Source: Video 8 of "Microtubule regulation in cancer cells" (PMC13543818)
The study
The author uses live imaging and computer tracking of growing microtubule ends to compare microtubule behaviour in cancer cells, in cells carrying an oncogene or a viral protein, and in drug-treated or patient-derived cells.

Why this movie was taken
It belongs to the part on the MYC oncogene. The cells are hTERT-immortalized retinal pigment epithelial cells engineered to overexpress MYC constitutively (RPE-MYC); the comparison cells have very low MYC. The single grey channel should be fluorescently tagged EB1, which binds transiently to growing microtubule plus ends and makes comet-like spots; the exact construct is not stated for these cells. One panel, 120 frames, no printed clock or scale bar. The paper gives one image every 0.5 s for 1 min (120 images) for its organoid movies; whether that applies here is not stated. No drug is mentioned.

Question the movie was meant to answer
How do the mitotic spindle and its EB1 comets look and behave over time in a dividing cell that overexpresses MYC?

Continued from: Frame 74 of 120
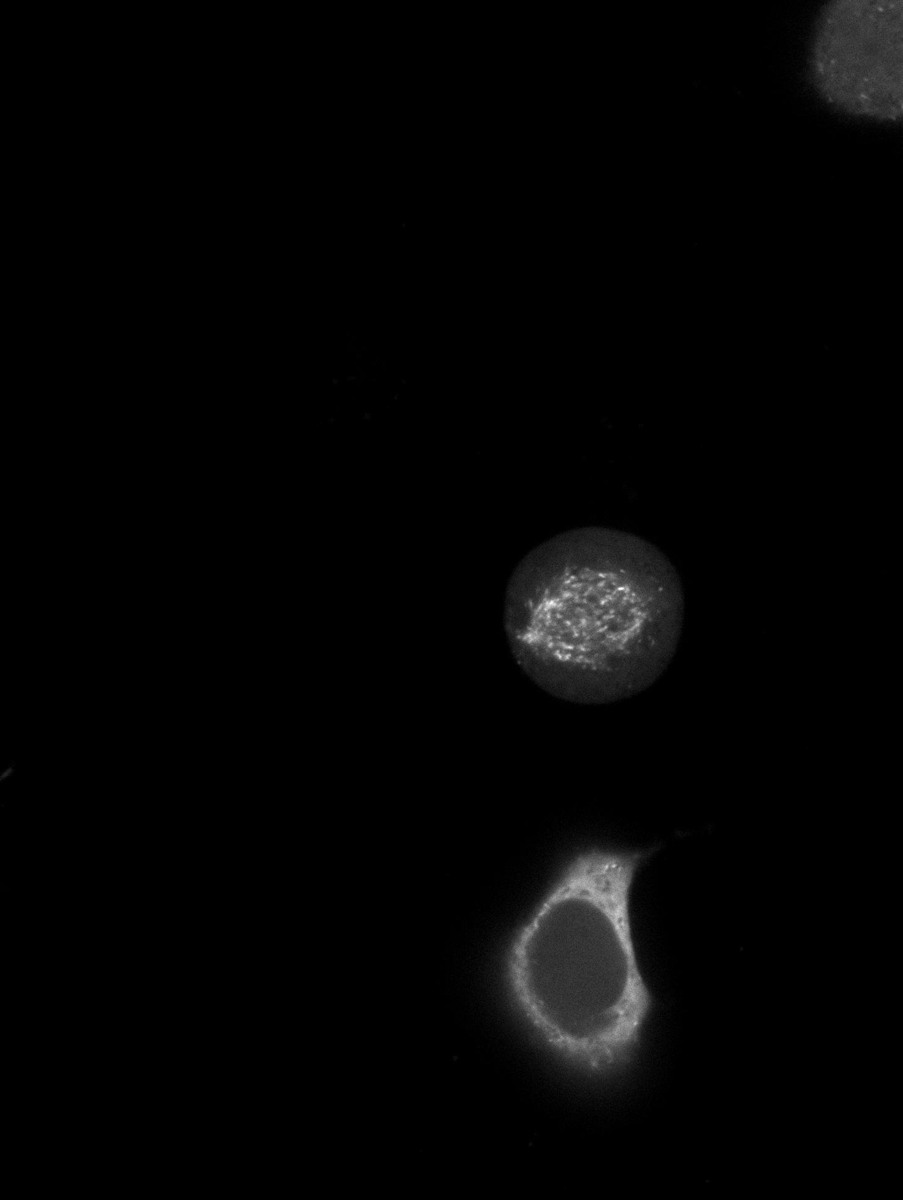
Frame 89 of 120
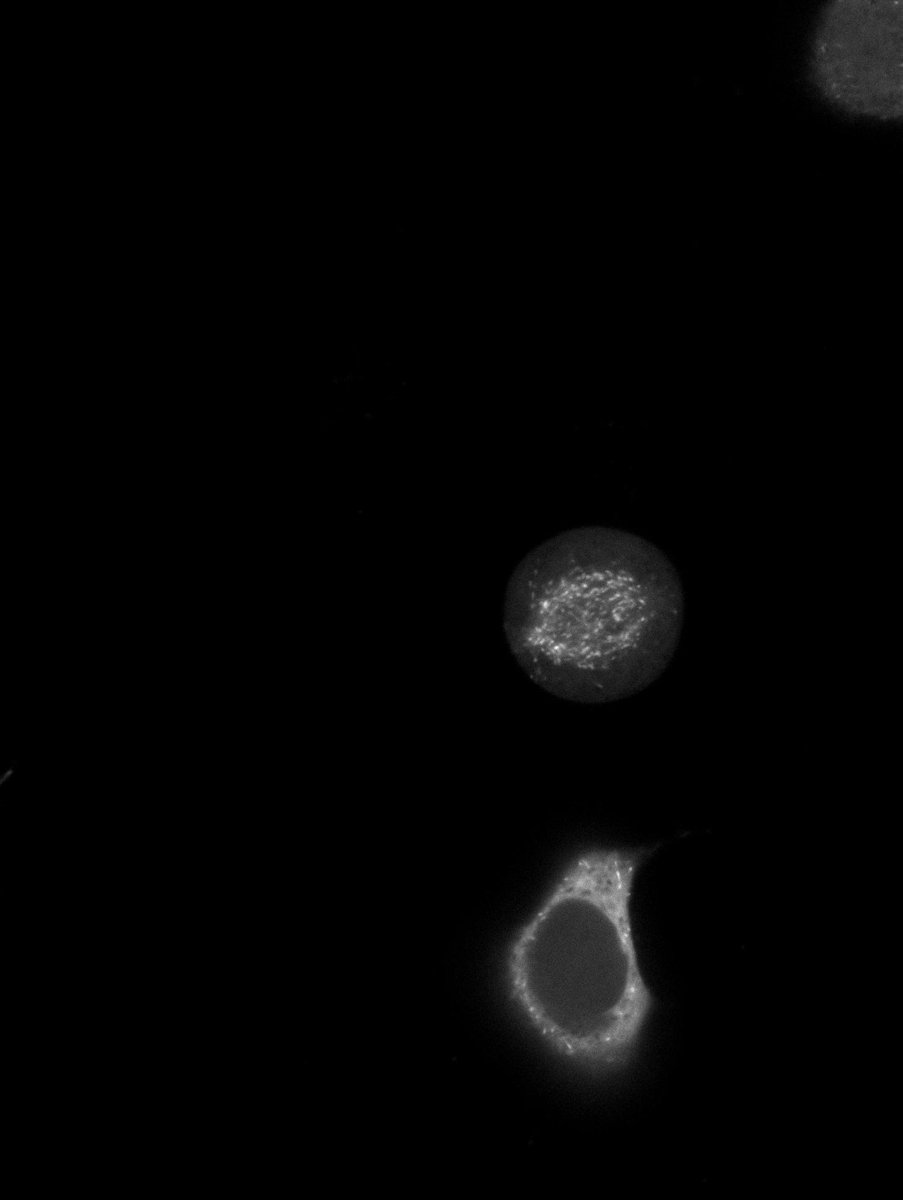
The spindle completes one swing and starts the next, and its near pole appears and leaves with it. The axis rolls a further 6 degrees to its flattest, and there EB1 comets at the pole tighten into a compact star with a streak running to the adjacent cortex. It then turns back by about 10 degrees, and the core loosens until only scattered short ends remain. The aligned dashes in the spindle body give way to denser dots as the core goes. The pole's sharpest view at one extreme of the swing suggests that rocking tips it into the section.

The interphase neighbour does not turn, but its comets are blurred while the pole is sharp and become bright streaks along the margin as the pole fades. A separate cell should not follow one spindle's rocking, so some shared focus drift probably adds to it here.

Astral comets persist, including one in the cytoplasm flanking the spindle. Microtubule growth continues throughout, spindle length changes by only a few per cent, and there is no visible anaphase.

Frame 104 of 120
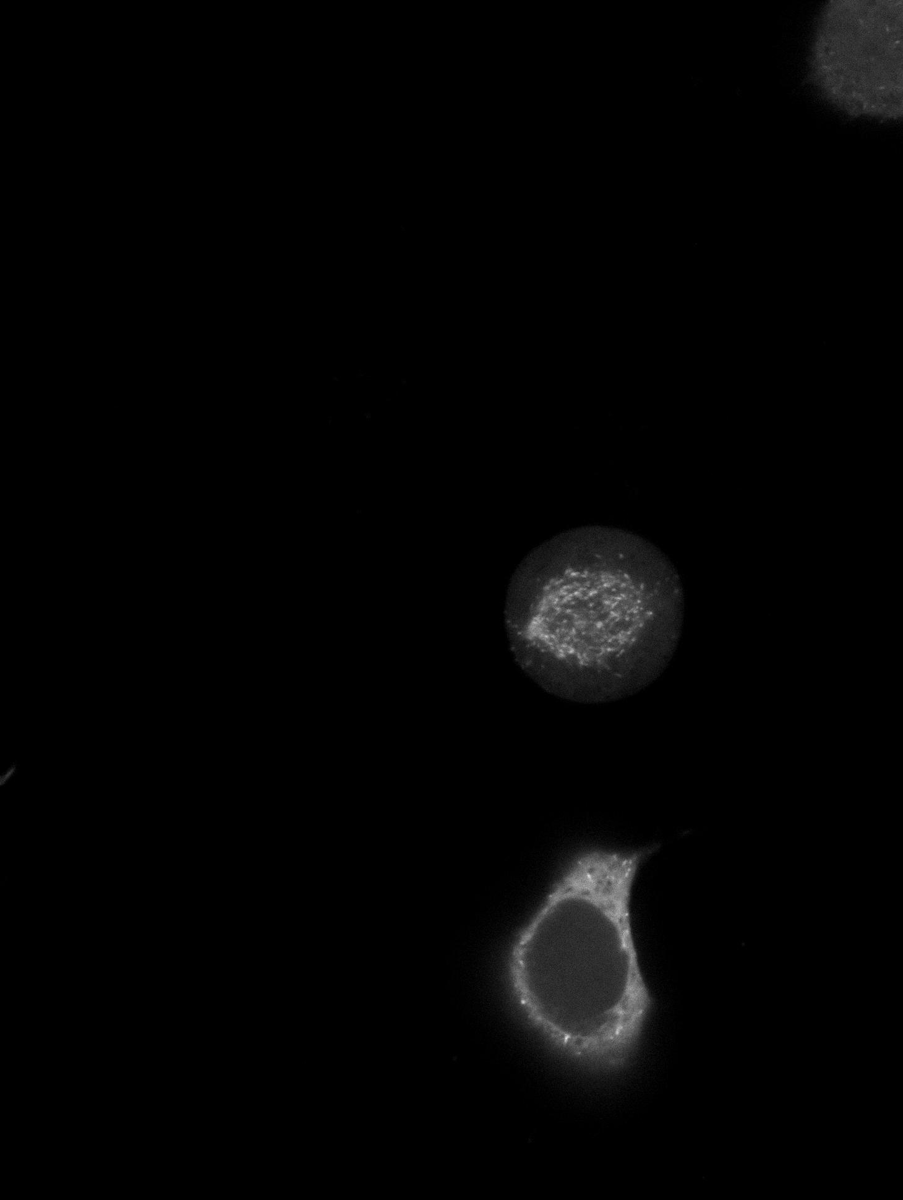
The spindle rocks once more, and its near pole is lost and regained. The axis turns by another 3 degrees early on, and the pole's remaining EB1 comets scatter into separate dots. It then rolls back by about 12 degrees before the end, and comets gather again beside the same stretch of cortex into a bright, slightly loose cluster at the spindle's tapered end. Such repeated returns suggest a centrosome that keeps nucleating while rocking carries it in and out of the imaged section.

In the interphase neighbour, the long streak near the thin process advances toward the margin and shrinks to a spot early in the interval, and new short comets then appear there and along the opposite margin. EB1 has probably left ends that paused, shrank or moved out of focus while binding others. These comets stay crisp as the pole returns, so shared focus drift alone cannot explain its comings and goings.

Astral comets lie near the cortex on both sides of the mitotic cell, and its spindle neither elongates nor splits, so anaphase has not visibly begun.

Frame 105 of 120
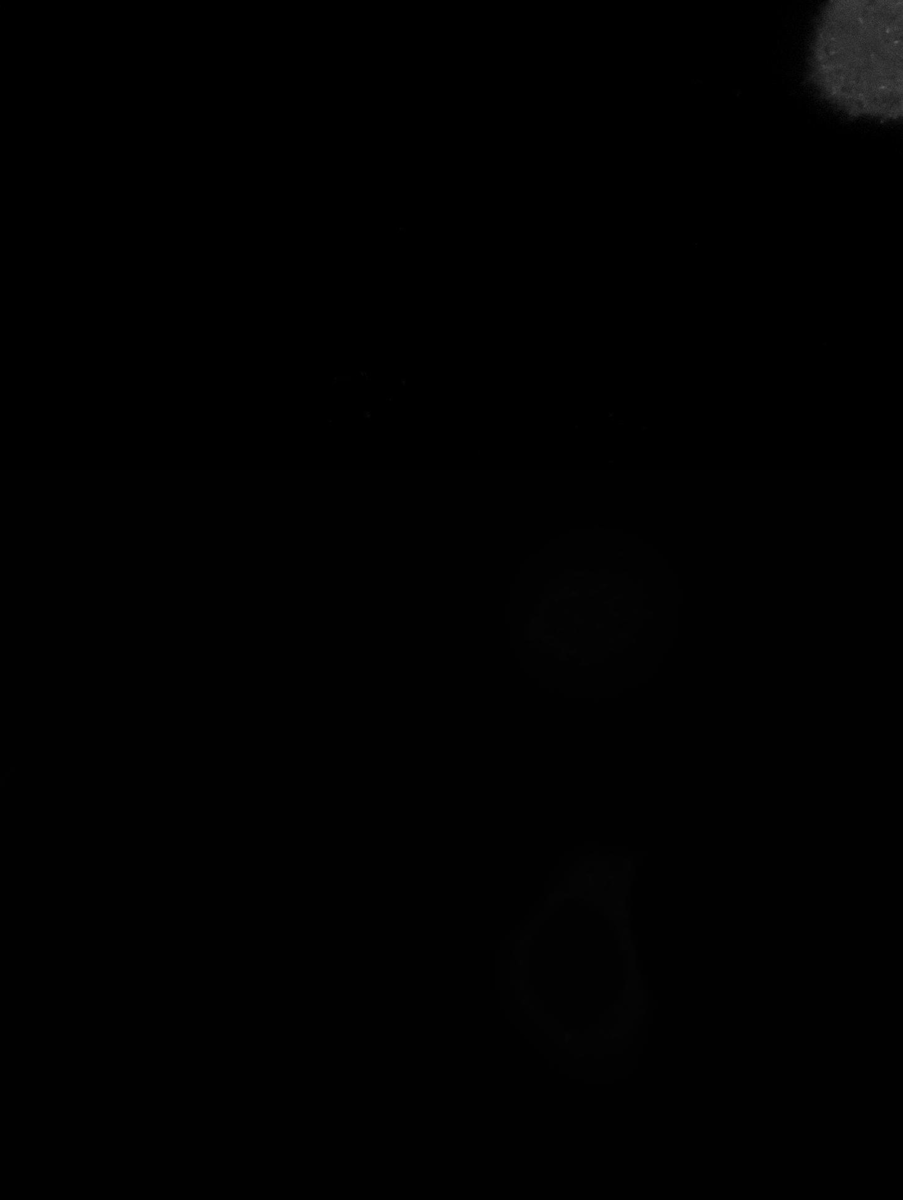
The mitotic cell and its interphase neighbour have almost certainly kept their microtubules and EB1 through this single step. As in the earlier incomplete images, both drop to near darkness below a straight line that also crosses empty background, while the field-edge cell above it keeps its EB1 level and comets.

The faint trace preserves a round cell, a spindle of the same size and axis still tapering to a brighter cluster at the near pole, and a neighbour with a darker, intact nucleus. That matches the frame before, so nothing suggests anaphase or envelope breakdown. The trace is too coarse for individual growing ends to be followed, and whether the pole goes on to rebuild a compact core must wait for a complete image.

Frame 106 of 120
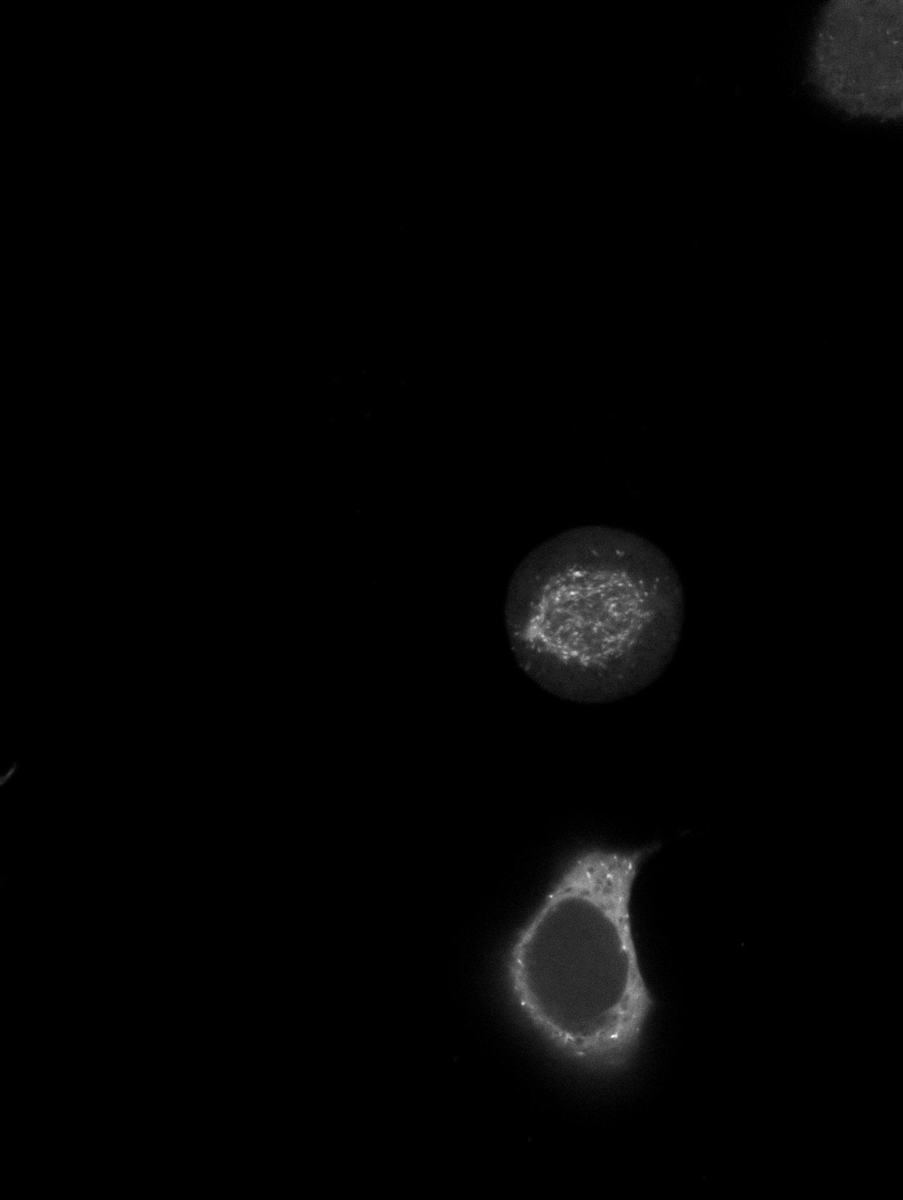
The mitotic spindle is still intact and growing at steady state, so the darkness one frame ago was an incomplete image, not a loss of EB1 or microtubules. EB1 comets again converge on a bright but loose cluster at the tapered near pole. The pole's return has therefore held, without a compact core yet. Many other comets line the two flanks of the spindle, curving from that pole around a more sparsely dotted interior. This could be microtubules growing around the chromosomes, but the chromosomes are unlabelled and an oblique section could look similar. A few astral ends lie near the cortex beside the near pole and in the cytoplasm flanking the spindle. The halves have not separated, so anaphase has not visibly begun.

The interphase neighbour keeps its intact nucleus and EB1-rich cytoplasm, with crisp comets near the thin process and in the narrow strip between nucleus and cell margin. Both cells being sharp together again argues against focus drift as the only cause of the pole's disappearances, and leaves the spindle's own rocking as the likelier main one.

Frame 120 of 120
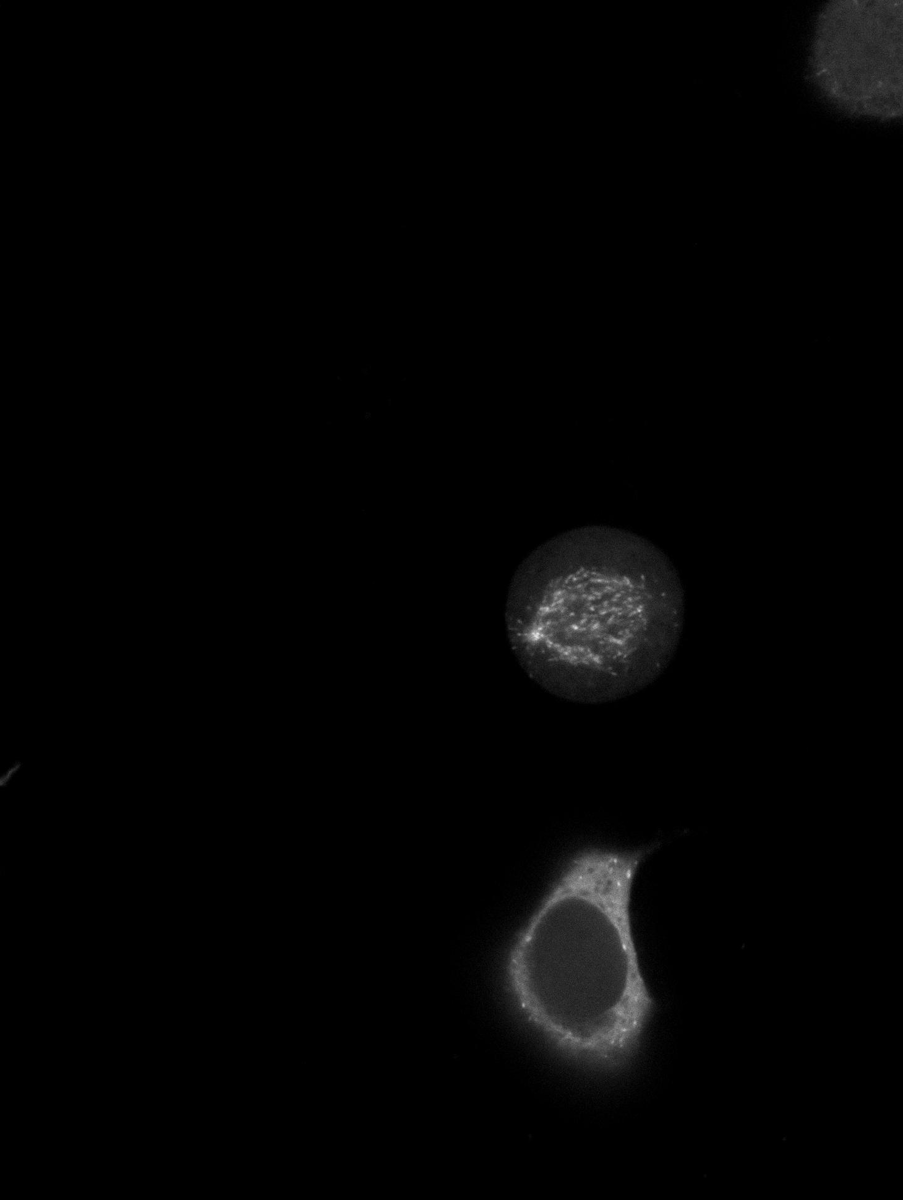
The near pole rebuilds its compact core and the spindle ends the movie still growing at steady state. EB1 comets there tighten into an intense focus by about a third of the way through the interval, and short streaks then radiate from it to the adjacent cortex, as expected of astral ends leaving a centrosome. The core dims afterward but persists. Spindle comets lengthen into dashes along the pole-to-pole axis, and one flank forms a distinct bundle running from the pole, so the section now probably lies closer to that axis.

The rocking has nearly stopped, since the axis stays within about 3 degrees here. The core therefore brightens without a visible turn. As it does so, many of the interphase neighbour's marginal comets become weaker, which favours focus drift for this change, with out-of-plane tilting or new nucleation possibly contributing.

The halves never separate or elongate, so no anaphase is seen in this movie. Whether the cell is waiting on chromosome attachment cannot be judged without labelled chromosomes, and any effect of MYC needs the low-MYC cells.

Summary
Microtubules in the mitotic cell keep growing at their plus ends, and EB1 marks each end only while it grows, so the spindle holds its form while its comet pattern turns over. It stays bipolar throughout: most ends tracked in the near half grow away from the near pole, and most in the far half grow the opposite way. The spindle also rocks. Its axis swings to and fro by up to about 18 degrees, with extremes near frames 24, 50, 61, 80, 93 and 102, while the cell outline and interphase neighbour do not rock. The near pole's compact EB1 focus is lost by 35, back by 47, gone by 66, compact around 80, scattered by 89, loose by 104 and compact by 111. It is generally brighter near one extreme of the swing, so rocking probably tips it in and out of the section; focus drift adds at times.

EB1 signal falls to about half in all three cells, which suggests bleaching. Frames 36, 48, 49, 50, 73 and 105 contain readout faults. If the paper's organoid timing applies (0.5 s per frame), the movie lasts one minute and one swing cycle takes roughly 15 to 20 s. No anaphase occurs.

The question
The movie answers this partly. It shows a bipolar, comet-rich spindle that nearly keeps its length but not its orientation, with a nucleating pole near the cortex and sparse astral growth (frames 1, 9, 51, 106 and 120). About 86% of ends tracked in the near half move away from the near pole, against 28% in the far half, so growth runs from both poles toward the middle. Frame-to-frame comparisons such as 1 to 2 and 36 to 37 show comets rearranging within a steady outline. No halves separate, so this is steady growth in probable late prometaphase or metaphase. The movie cannot give growth speeds in physical units without a known interval and scale, and cannot judge chromosome alignment. High MYC shortens and widens metaphase spindles in engineered colon cancer cells [PMC6731591], but nothing here can be assigned to MYC without matched low-MYC cells.

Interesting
1. The spindle rocks, and its near pole tends to fade and return with the swing. In HeLa cells control spindles barely move, while excess NuMA and dynein at the cortex accompany large metaphase oscillations [PMC6599018], so unbalanced cortical pulling is a candidate here. I am confident of the rocking but not of its cause or of any link to MYC. Tracking both poles in fast z-stacks in high- and low-MYC cells, then inhibiting dynein, would test it.

2. The far pole never forms an equally bright focus, yet comets fan out from a point just past that end (frames 9 to 24). Spindle tilt is most likely, but unequal centrosome maturation is possible. My confidence in real asymmetry is low. Three-dimensional imaging of EB1 with γ-tubulin or pericentrin at both poles would decide, compared with low-MYC cells.

3. Diffuse EB1 is much lower in the mitotic cell than in its interphase neighbour. This could reflect different reporter expression, rounding and focus, or EB1 taken up by the many growing ends. I am sure of the difference but not its cause. Following single cells from interphase into mitosis and measuring total EB1 in z-stacks would test it.

